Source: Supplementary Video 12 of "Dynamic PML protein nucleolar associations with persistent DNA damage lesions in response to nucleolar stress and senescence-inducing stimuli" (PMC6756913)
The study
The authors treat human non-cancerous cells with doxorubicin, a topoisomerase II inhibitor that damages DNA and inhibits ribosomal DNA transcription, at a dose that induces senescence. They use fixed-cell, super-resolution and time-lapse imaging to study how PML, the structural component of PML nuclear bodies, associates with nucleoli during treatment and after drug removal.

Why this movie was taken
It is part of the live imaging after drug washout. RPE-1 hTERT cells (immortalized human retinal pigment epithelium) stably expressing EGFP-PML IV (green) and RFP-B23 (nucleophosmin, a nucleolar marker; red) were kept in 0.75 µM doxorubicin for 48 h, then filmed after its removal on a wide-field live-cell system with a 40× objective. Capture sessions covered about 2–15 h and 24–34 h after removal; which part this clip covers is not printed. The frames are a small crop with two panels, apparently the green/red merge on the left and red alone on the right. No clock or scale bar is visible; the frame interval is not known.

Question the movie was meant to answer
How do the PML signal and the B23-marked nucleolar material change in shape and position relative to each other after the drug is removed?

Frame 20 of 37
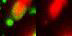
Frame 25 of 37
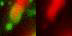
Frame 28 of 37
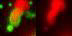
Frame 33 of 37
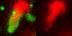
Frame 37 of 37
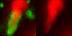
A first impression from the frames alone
A separate, B23-containing PML compartment comes back against the nucleolus and becomes the tip of its PML sleeve. Seen: the compartment is separate for most of the clip, nearly touches the coated end at frame 28, and shares one outline with it from frame 29 to the end. It stays the PML-richest tip. The B23 dip between them disappears from frame 29 and the B23 taper points at it. Established: the background notes cite the opposite order, with nucleolar funnels becoming separate PML compartments when polymerase I resumes. Inference: detachment may be reversible, or a free compartment may be recaptured by a nucleolus that still exposes or re-exposes a PML-binding surface. The compartment keeps its identity for about nine frames, which suggests two adhering shells and not rapid liquid-like coalescence. Stacking in depth is the main alternative.

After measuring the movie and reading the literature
Detached PML body rejoins a PML-coated nucleolus
In one cell recovering from the drug, a small separate PML ball holding a little nucleolar protein merges, as seen from above, with the PML sleeve growing on a nearby nucleolus; the authors print this same cell in a figure and count 3 such events among 63 bodies.

Cells recovering from doxorubicin usually turn a PML funnel on a nucleolus into a separate small body, the PML nucleolus-derived structure. The first reader saw the opposite order: a separate body joining a funnel. What is missing comes first: there is no depth information, exchange test or polymerase I marker, so contact, mixing and cause cannot be proved from this clip.

The observation itself holds, in one event in one clip. A gap in green separates body and sleeve in frames 2-27, nearly closes at frame 28 and is almost absent in 9 of 9 frames 29-37; the B23 dip is zero in the same nine. A neighbouring PML body, measured the same way, does not score as joined except in one defocused frame. That exception, and a brief false join at frame 18, show that single frames mislead; the evidence is the unbroken run, including sharp frames. The weak B23 spot is unlikely to be bleed-through, since other bright PML bodies lack it.

Two parts of the first wording go too far. A 'return' is not seen, because the clip starts with the body already separate. Nor does a bright tip for nine frames, about 45 min by inference, show two adhering shells: no boundary is resolved. Tip PML falls 27% from frame 28 to 34 without matching loss in neighbours, which hints at spreading. Against that, the tip stays brightest, and super-resolution images of other cells show forks with a distinct small ring at the tip. Docking and mixing remain about equally likely.

The sleeve also appears during the clip: green over the nucleolus rises from 30 to 83 by frame 13. Growth of the sleeve towards a passive body is therefore as good an account as movement of the body.

The source paper already reports it. Figure 5F prints this cell in this order as 'Fusion with fork-like PNAs'. Figure 5B and Supplementary Figure 7B give 2 of 35 and 1 of 28 bodies, 3 of 63, and Figure 5G draws the return arrow. The text ties the figure to Video 16, so this file appears misnumbered. The printed 12 h start has no matching arrow in Supplementary Figure 7B.

None of five other movies opened can test repetition. The nearest other paper, PMC11466457, reports a population shift from such bodies to forks and circles in fixed cells. Verdict: real, rare, already published; mechanism untested.

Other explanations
1. Overlap in depth without contact (about 15-20%): cannot be excluded in one wide-field projection; frame 18 shows brief apparent joining does occur. Against: nine consecutive frames and a common taper. 2. Blur (under 5% for the run): mimics joining in single frames (22), but sharp frames 28, 31, 32 and 34 stay joined. 3. Reversed order (under 3%): Figure 5F prints the same order under 'Fusion'. 4. Docking with the shell kept (about 35%, a form of contact): supported by the ring at fork tips in Figure 3B and Supplementary Figure 6B, D; the first reader's argument from nine frames of identity is weak, because no boundary is resolved after frame 29. 5. Sleeve growth reaching a passive body, not an active return: not separable here; the sleeve forms and lengthens during the clip.

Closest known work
PMC6756913 (opened; source): same cell, same reading, counts 3 of 63. Left as new: only the junction measurements and the file-number mismatch. PMC11466457 (eLife 2024, passages opened): same cell system; after TOP1 knockdown PML-NDS are largely substituted by forks and circles between 2 and 6 days. Same direction, but fixed populations, no body followed and no fusion shown. Other hits read only as abstract openings; none showed this event.

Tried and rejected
First tracking script failed and was rewritten. Duplicate frames: none. Bleed-through as source of the B23 spot: rejected. Blur as cause of the nine-frame run: rejected with added blur and a control body, though blur can fake single frames. Bleaching as cause of tip dimming: not supported by neighbouring bodies, but focus and shape remain. Tip values in frames 35-37 are cut by the image border and not used. s018, labelled Video 16, as a replicate: it is a cap-formation clip.

